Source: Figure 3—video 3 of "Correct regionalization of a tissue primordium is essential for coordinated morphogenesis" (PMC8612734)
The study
The authors film the Drosophila embryonic salivary gland placode, a flat, roughly circular patch of epithelium from which the gland tube forms. They segment and track its cells to compare cell behaviours in wild-type and mutant embryos.

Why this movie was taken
It is one of the extended recordings of embryos homozygous mutant for the transcription factor Huckebein (hkb[2]), used for strain rate analysis alongside control movies (experiment ExpID0678). Left panel: cell membranes (Ubi-RFP-CAAX). Right panel: non-muscle myosin II (sqhGFP, tagged regulatory light chain). Both are shown in inverted grey, so darker means more signal. The live embryo was imaged as confocal z-stacks. The paper's figures place anterior left and dorsal up; the movie probably does too. The placode is not outlined in the two frames seen. The printed clock (min:s) runs from -20:51 to 126:39; for mutants, time zero was aligned by general embryo landmarks such as tracheal pits and segmental grooves. Scale bar 20 µm.

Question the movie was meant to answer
Without Hkb, how do cell shapes, cell arrangement and myosin II in the placode change over time, if at all, and where?

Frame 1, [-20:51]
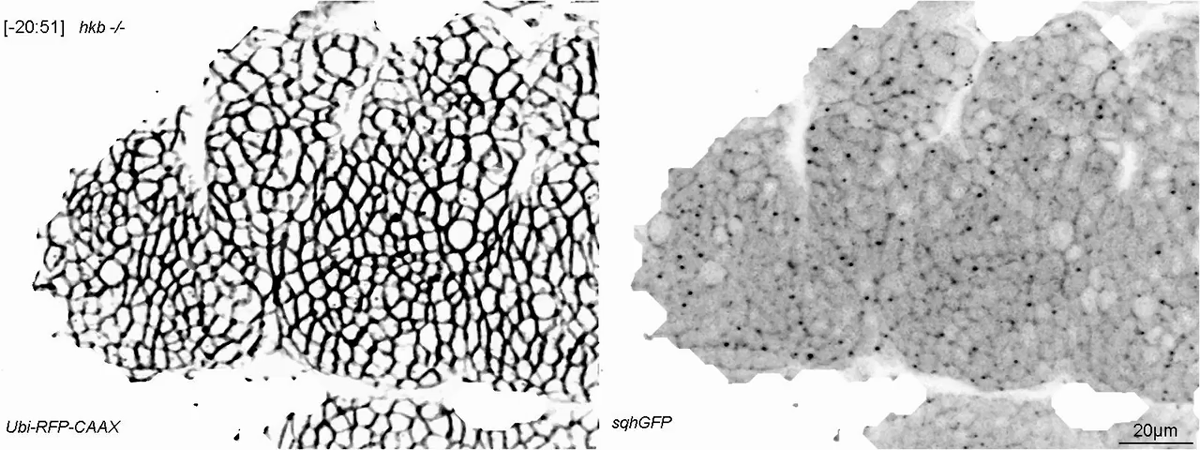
The salivary gland placode is a patch of about a hundred ectodermal cells on each side of the embryo's ventral surface, still embedded here in a continuous epithelial sheet. In wild type, cells near its dorsal-posterior corner constrict their apices first, using pulsing apical-medial myosin II, and form an off-centre pit. Cells farther away elongate toward the pit and intercalate, feeding the sheet into a narrow tube, while a myosin cable marks the placode boundary. Earlier work found that without Huckebein the pit forms too centrally and tube shape is abnormal, so this recording tests whether Hkb sets where and when these behaviours begin.

At this stage the tissue is still at the surface: membranes form an unbroken mosaic with no obvious pit, interrupted only by clefts that are probably segmental grooves. Scattered large, round cells are probably in mitosis. Myosin is mostly diffuse, with faint junctional signal and compact spots throughout the ectoderm; many spots may be midbody remnants from recent divisions, so they need not report constriction. One faint myosin line in the central ectoderm lies near a row of small apices. It could be an early boundary or local contraction, but one frame cannot distinguish these.

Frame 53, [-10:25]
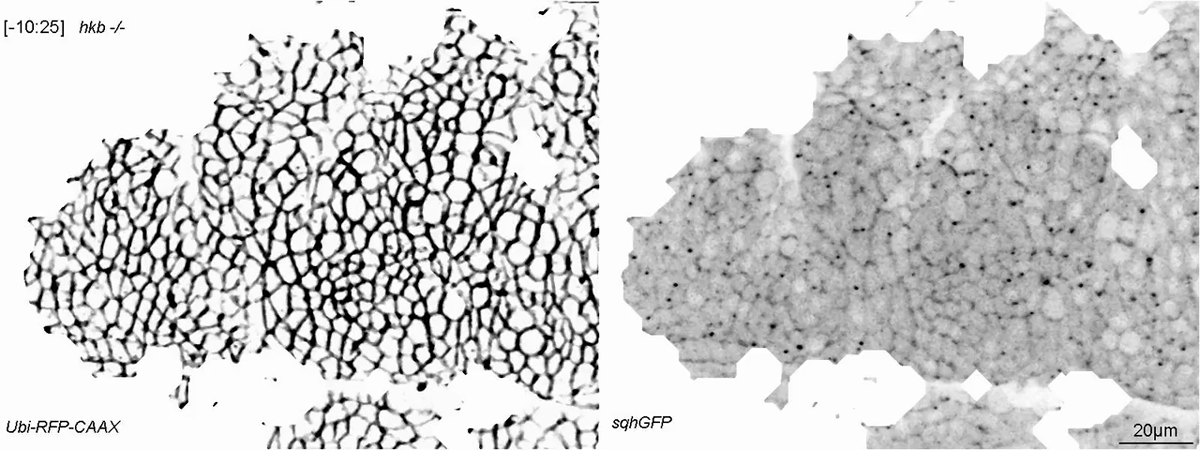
The central ectoderm is beginning to differ from its surroundings: a cluster of small apices, probably part of the placode, now stands out among larger cells, while the sheet stays continuous and no pit has opened. Myosin outlines more junctions in and around this cluster and gathers in a few stronger foci, including one near its posterior side that appears late in the interval. This suggests that junctional tension is rising. It is not yet evidence of apical-medial constriction, because the signal is weak and some foci may still be midbody remnants.

The faint myosin line noted earlier has not matured into a continuous cable, so it remains weak evidence for a placode boundary. Large, round, myosin-pale cells are now common posterior to the cluster and come and go elsewhere, as expected if ectodermal cells are rounding for mitosis. Wild-type salivary gland cells stop dividing once specified, but fixed hkb mutant glands contain mitotic cells (PMC10869137), so round cells here could belong to the placode as well as to its neighbours. The contrast in cell size therefore probably mixes divisions with any early constriction. Without Hkb, placode organisation is at most just starting.

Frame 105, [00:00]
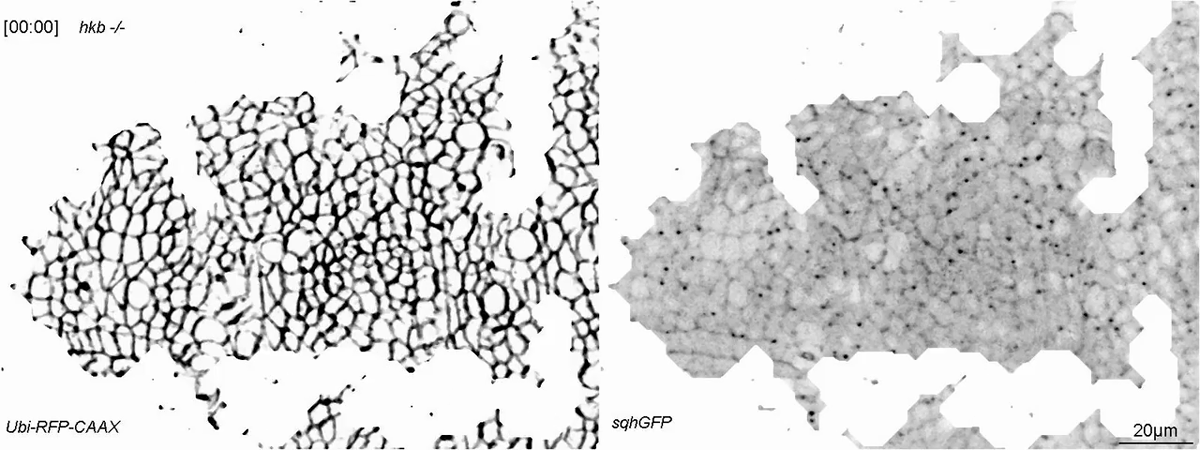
At time zero, the placode has begun to organise but not to invaginate. The central cluster of small apices persists and is now more distinct, with somewhat larger cells around it and no opening in the sheet. Because the cluster holds its place while round cells come and go, local apical narrowing is becoming more plausible than contrast with dividing neighbours alone. Myosin forms a fine mesh over these cells, with no strong focus dominating, so any contraction is probably weak and shared among many cells. The posterior focus noted earlier has not become a lasting centre.

Just anterior to the cluster, myosin lines a short, curved run of junctions. This could be part of a placode boundary, but it does not encircle the tissue. Large, myosin-pale cells now appear anterior to the cluster and in the next segment forward, probably rounding for mitosis. Time zero here is set by embryo landmarks, so the absence of a pit does not by itself show a delay caused by losing Hkb.

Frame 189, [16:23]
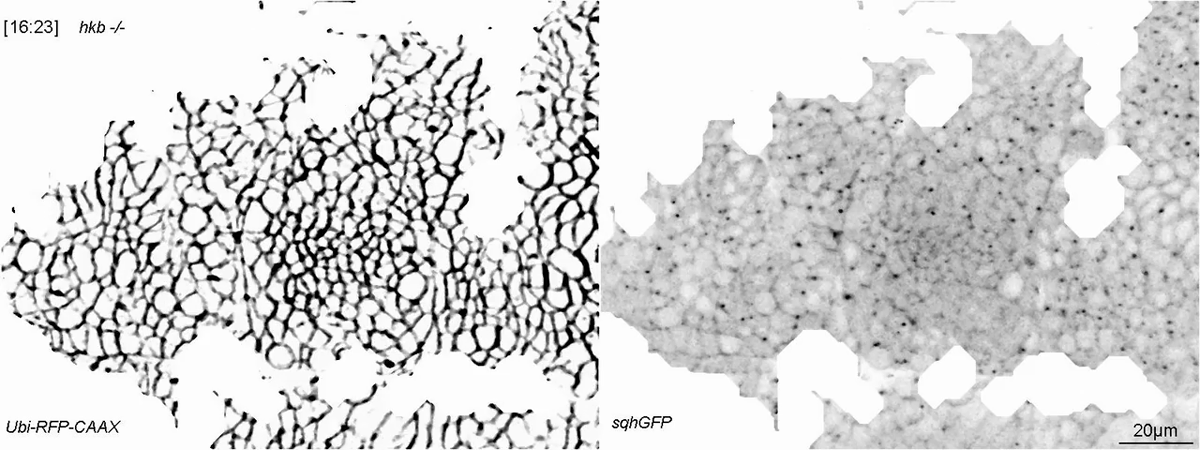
The mutant placode is now narrowing its apices collectively, still without folding inward, while a few of its own cells go on dividing. The patch of small apices has become denser and wider since time zero, and it now stands out from larger cells around it. Myosin has become enriched across the same patch, about 1.5 times the neighbouring ectoderm, as a fine mesh and haze rather than one dominant focus. This overlap strengthens the case for real apical constriction, probably with some medial myosin, though pulses cannot be resolved here.

The small apices lie near the middle of the myosin-rich region, with no obvious bias toward its dorsal-posterior corner, where wild-type cells constrict first. That fits the central pit reported for hkb mutants, but without a placode outline or a pit the position is only suggestive.

One cell in the anterior part of the patch elongates and splits by 02:58. Another, touching the smallest apices, is round and myosin-pale at 05:57, elongates at 10:25 and becomes two cells at 11:55 with myosin between them, as in cytokinesis. Wild-type gland cells no longer divide at this stage, whereas fixed hkb mutant glands contain mitotic cells (PMC10869137). The curved myosin run anterior to the patch fades to a short segment and focus, so a complete boundary cable is still not evident.

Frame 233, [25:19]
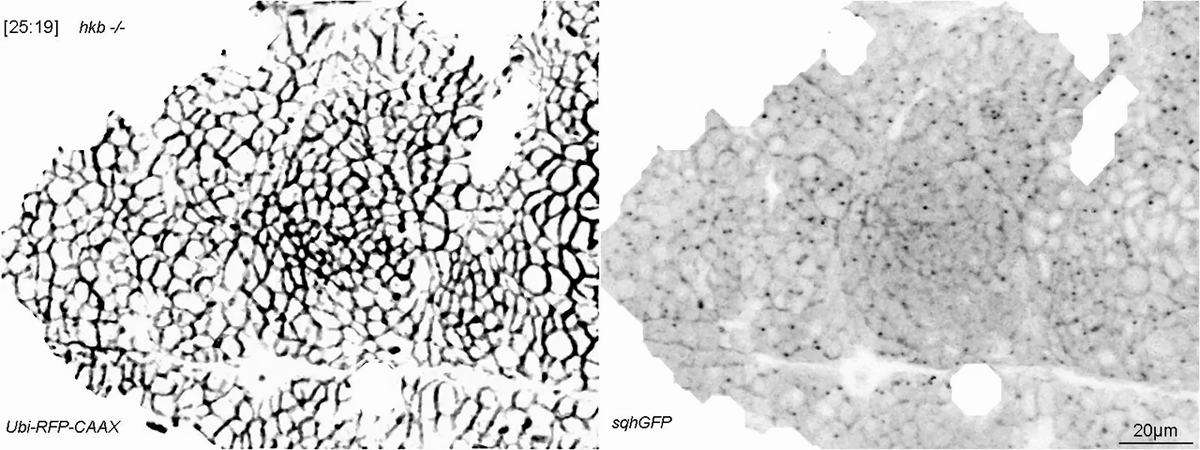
The mutant placode is becoming a distinct, nearly round contractile field, while its surface remains unbroken by a pit. Myosin haze and mesh now fill a disc with a clearer edge against the paler ectoderm, and curved runs of myosin-lined junctions follow its anterior and dorsal sides. They are stronger evidence than the earlier short segment that a boundary cable is assembling, although it is still faint and discontinuous. If so, boundary specification does not strictly require Hkb.

Inside the disc, the smallest apices still crowd near the middle, not toward the dorsal-posterior corner, which strengthens the earlier hint of misplaced constriction. Their narrowing has progressed little, so tension is probably spread across many cells.

Near the posterior edge, apparently just inside the disc, a large, round, myosin-pale cell persists until 20:51 and then becomes two cells at 22:21, with myosin concentrated between them. This is cytokinesis, and probably another placode cell dividing, as expected if losing Hkb lets gland cells re-enter mitosis (PMC10869137). A small cluster of myosin spots dorsal-posterior to the disc appears partway through; it seems to lie outside the placode and has no accompanying pit there.

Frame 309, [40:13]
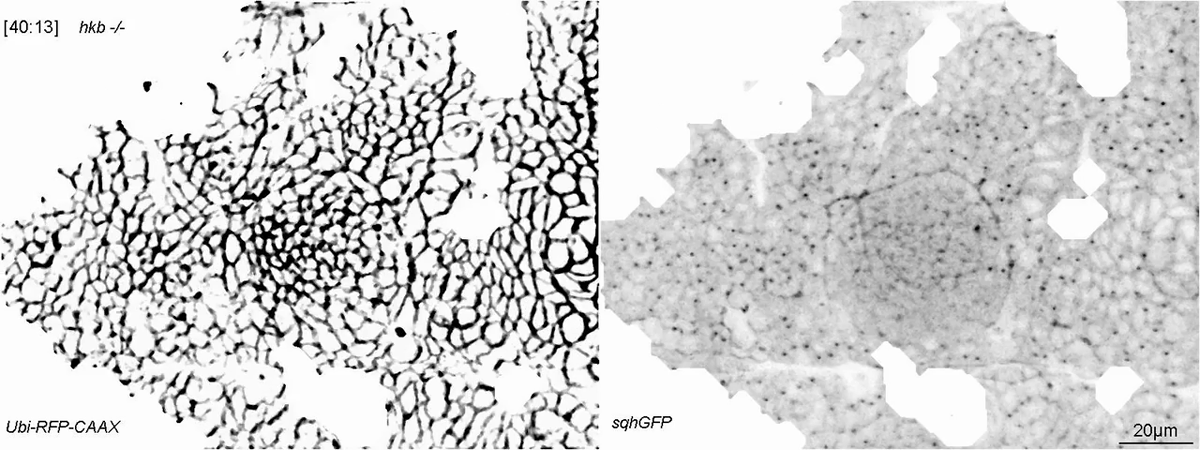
The mutant placode is now building a tensile boundary while its interior keeps constricting, yet it still has no open pit. Myosin first strengthens at the anterior-dorsal corner, then along the dorsal edge and down the posterior side. By the end it forms a nearly continuous arc there, but remains weak ventrally. This confirms the cable suspected earlier, so boundary assembly does not strictly require Hkb. In wild type, such cables depend on uneven Crumbs at the placode edge, which probably still works here. The arc's straightened junctions suggest tension, though only laser cuts would show it.

Inside, the smallest apices have packed more tightly in the central-to-anterior placode, beneath a sharper myosin mesh, while many cells ventral to them look elongated. Constriction is therefore progressing, but away from the dorsal-posterior corner where wild-type cells start. Hkb probably helps focus where constriction begins rather than permitting contractility itself. The compact posterior myosin focus is not matched by a pit.

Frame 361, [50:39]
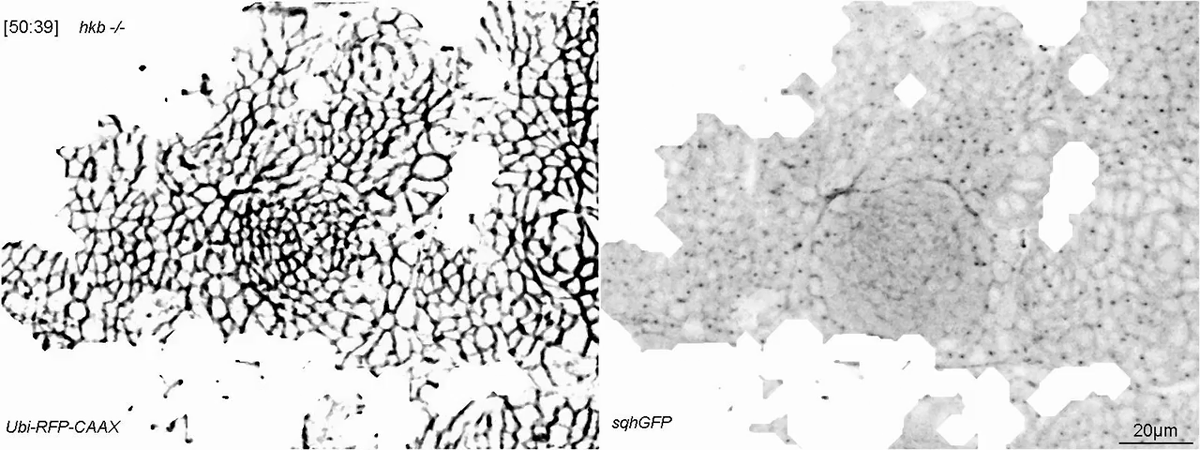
The mutant placode is now concentrating tension at its anterior-dorsal corner, while the cells inside constrict collectively without opening a pit. Myosin thickens there into a short, dense bar that joins the dorsal cable. Cells just outside stretch and fan toward this corner, as expected if it pulls on its neighbours, although a nearby groove or fold could also align them. This corner is not the dorsal-posterior site where wild-type cells start.

The cable persists dorsally, but its posterior side, strong early in the interval, is now fainter and broken, so the nearly continuous arc noted earlier was not stable. The compact posterior myosin focus has also faded, making it a poor candidate for a pit-forming centre.

Inside, small apices form a broader, more even patch with curved rows, beneath a fine myosin mesh. Many cells are probably sharing the contraction, consistent with Hkb helping to focus it. A large cell at the anterior margin gives way to smaller ones, probably through division.

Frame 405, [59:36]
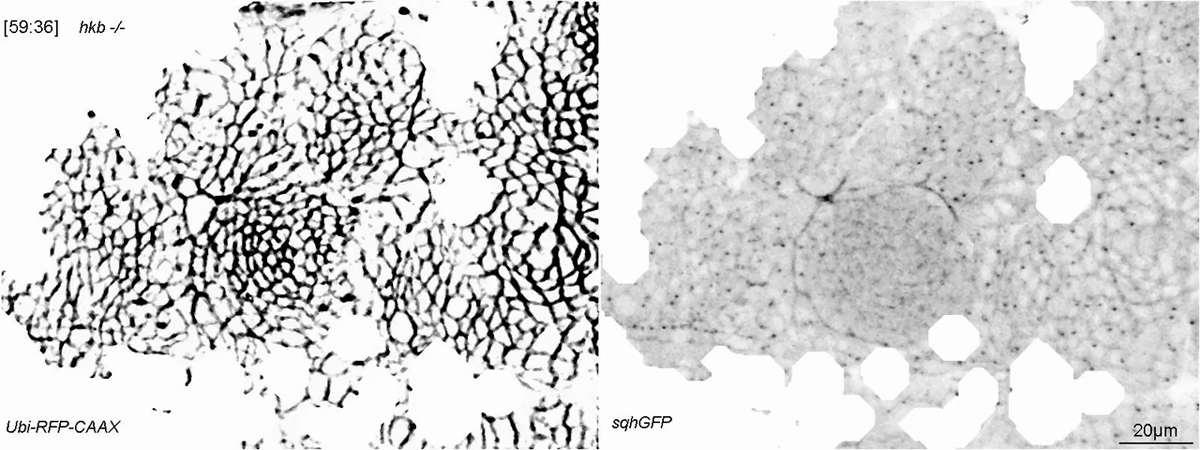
The mutant placode is rounding up within a smoother myosin boundary, while its cells stay at the surface and no pit opens. The anterior cable, patchy before, becomes a continuous curve running from the anterior-dorsal corner toward the ventral side and joining the dorsal arc. The posterior and ventral edges remain faint. The cable's smoothness suggests that tension is shared along linked junctions, further evidence that boundary assembly does not strictly require Hkb.

At the anterior-dorsal corner, the dense myosin bar shortens into a compact focus where several myosin-lined junctions meet. Cells dorsal to it remain fanned, and a large cell sits just anterior. The focus is probably a tensile junction between the cable and neighbouring ectoderm, rather than a pit centre.

Inside, small apices now occupy most of the disc, with the largest toward its ventral side and no longer an anterior bias. Their median area, about 12 µm², has hardly changed in this interval but is below the 14 µm² of 40:13, and the disc is still about 49 µm across. Contractility is therefore present without an obvious dorsal-posterior focus, and is probably too dispersed to drive local inward folding yet.

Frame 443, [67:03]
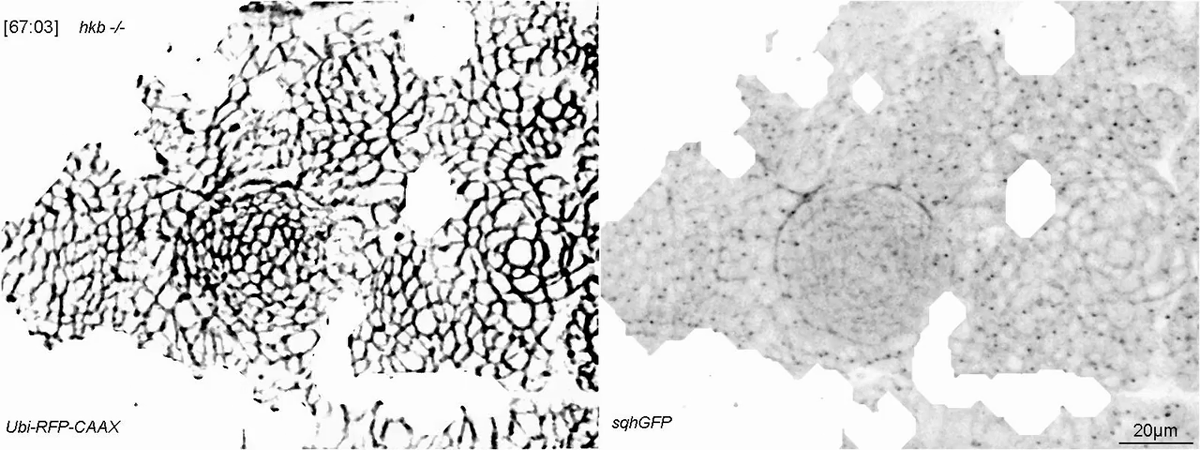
The mutant placode is settling into a nearly circular field, with tension probably spread around its rim rather than drawn to one corner. The anterior-dorsal myosin focus persists for most of the interval, then weakens into the cable. The large cell anterior to it narrows earlier and is no longer distinct by the end; division or changing neighbour forces could explain this. Myosin still lines the anterior and dorsal edges most strongly, with a fainter ventral rim.

Inside, cells now lie in clearer curved rows parallel to that rim, and many near the dorsal and ventral edges look elongated along it. Myosin forms fine, similarly curved strands. Wild-type cells instead elongate toward the off-centre pit, so this pattern suggests that the mutant lacks such a pulling centre; a gently curved surface could also contribute. The disc has not visibly shrunk and no pit opens, so contraction remains dispersed.

Posterior to the placode, a newly distinct round cell within whorled neighbours is probably entering mitosis.

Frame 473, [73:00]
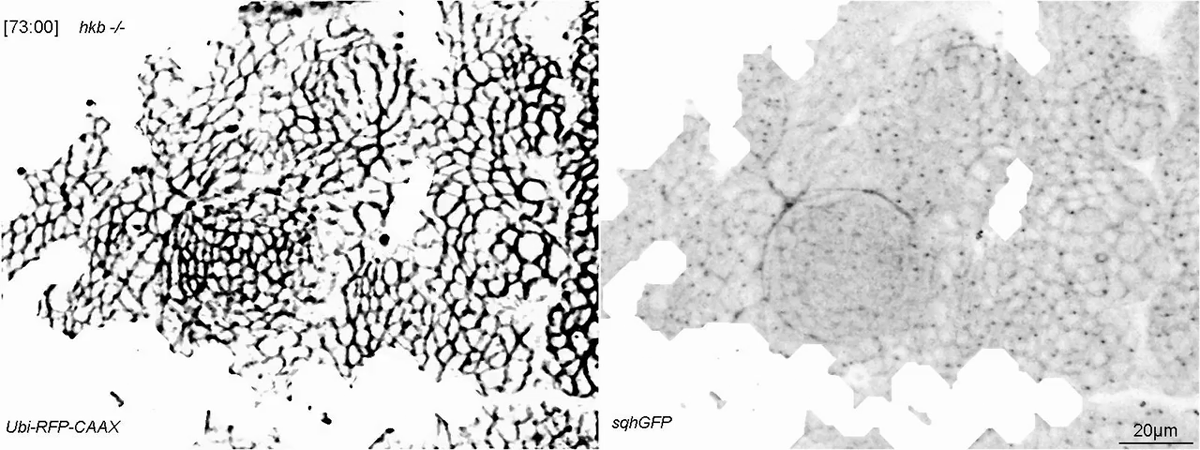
The mutant placode is again concentrating tension at its anterior-dorsal corner, so my earlier reading that tension was evening out around the rim was premature. Myosin builds up there from about midway through the interval, in the dorsal cable and in a short branch running into the ectoderm outside. Cells beyond the corner converge on this junction, as expected if the cable pulls on its neighbours. The anterior rim remains continuous but fainter, while the posterior and ventral rims stay weak.

Inside, small apices still lie in ordered rows, especially along the anterior side, under diffuse, fine myosin with no dominant focus. The disc has not clearly shrunk and no pit opens, so a strong local cable is evidently not enough to fold the tissue. Membranes fade along the posterior margin; this could be slight sinking, but a groove or a change in the imaged surface is equally possible.

Posteriorly, the round cell loses its prominence as a neighbour rounds, consistent with successive mitoses.

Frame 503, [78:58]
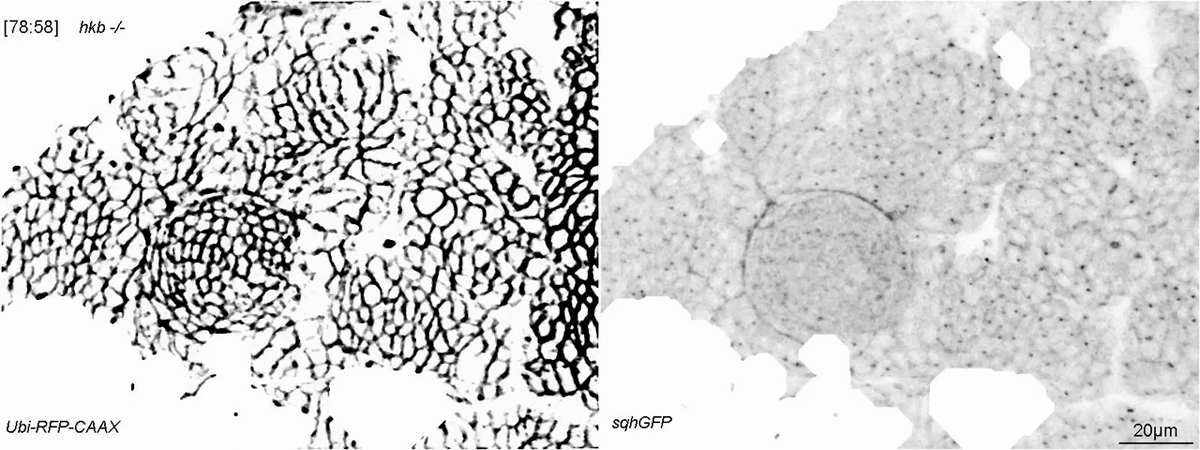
The mutant placode is redistributing tension along its rim again, and its cells still do not fold inward. The anterior-dorsal myosin focus weakens early, while the cable spreads into a smooth arc along the dorsal and anterior edges and, more faintly, around the ventral-anterior side. The corner focus therefore comes and goes rather than forming a stable organising centre, and the arc's roundness fits tension shared between linked junctions.

Inside, small apices remain evenly packed, with curved rows nearest the rim, under diffuse myosin that has no dominant focus. The disc is now about 45 µm from anterior to posterior, nearly a tenth narrower than at 59:36, so it is drawing in slowly, but no pit is visible. A membrane-poor gap now borders its posterior edge, but a groove or the choice of imaged surface could explain this as well as sinking.

Farther posterior, a large round ectodermal cell elongates and then gives way to two smaller cells, strong evidence that it divided. The epithelium outside the placode is thus still proliferating, while no comparable rounding is evident inside during this interval.

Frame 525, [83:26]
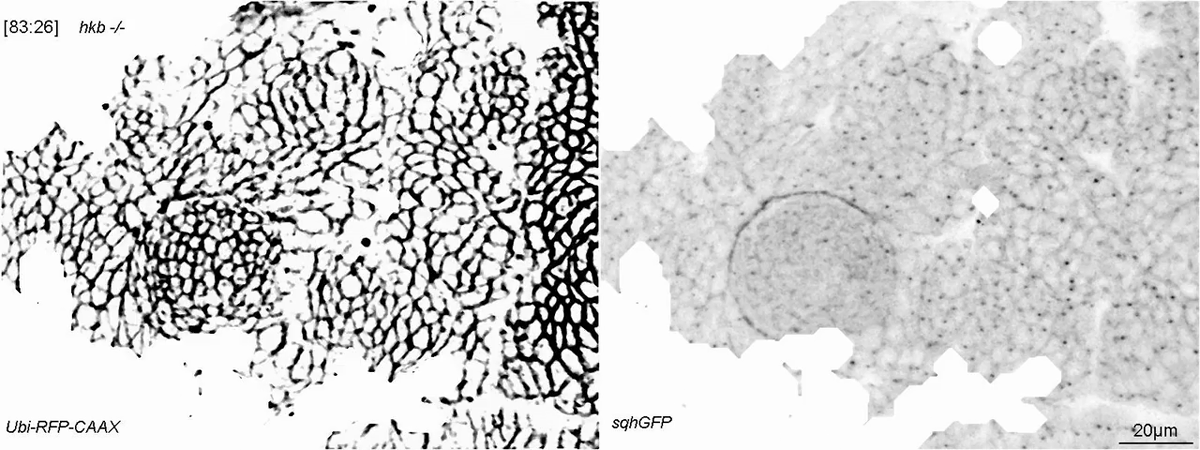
The mutant placode holds its tension along a smooth dorsal-anterior rim, with little net change in shape. The myosin branch running outside the anterior-dorsal corner fades, leaving an arc that is clearest over the dorsal side, continues more faintly down the anterior side and is nearly lost posteriorly. With that outside branch weakened, the cable is probably pulling mainly along its own length, although dorsal neighbours remain stretched and aligned toward the corner.

Inside, apices stay small under diffuse myosin with no dominant focus, but the concentric rows noted earlier look less regular, so that ordering may be unstable. The membrane-visible patch is slightly narrower posteriorly, whereas the myosin disc keeps its width. This argues against overall shrinkage; slight sinking or the choice of imaged surface could explain the lost outlines. No pit is visible.

Posterior to the placode, a large round cell persists through most of the interval, then gives way to smaller cells, probably through division. Another round cell nearby remains undivided.

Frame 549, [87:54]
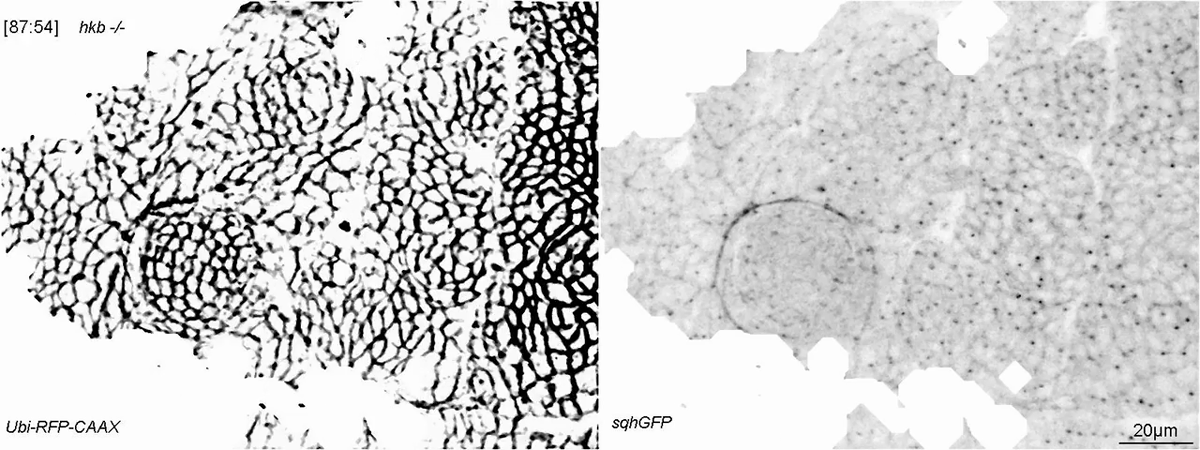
The mutant placode is closing its myosin ring more completely and drawing in slowly, but it still opens no pit. Myosin returns to the anterior-dorsal corner as a dense stretch with small foci, and the cable now continues faintly down the posterior side, which was almost lost before. The corner focus thus recurs, as expected if tension there fluctuates rather than settling into a fixed centre.

The ring is now about 43 µm from anterior to posterior. This continues a slow narrowing of roughly a tenth over the past half hour, small within any single interval. Inside, apices stay packed in curved rows under diffuse myosin. A thin membrane-poor crescent now separates them from the anterior rim, matching the posterior gap. Cells just inside the cable may be tilting or sinking all round, rather than at one off-centre point, but the choice of imaged surface could produce the same loss.

Farther posterior, a round ectodermal cell is replaced by two adjacent cells, probably its daughters.

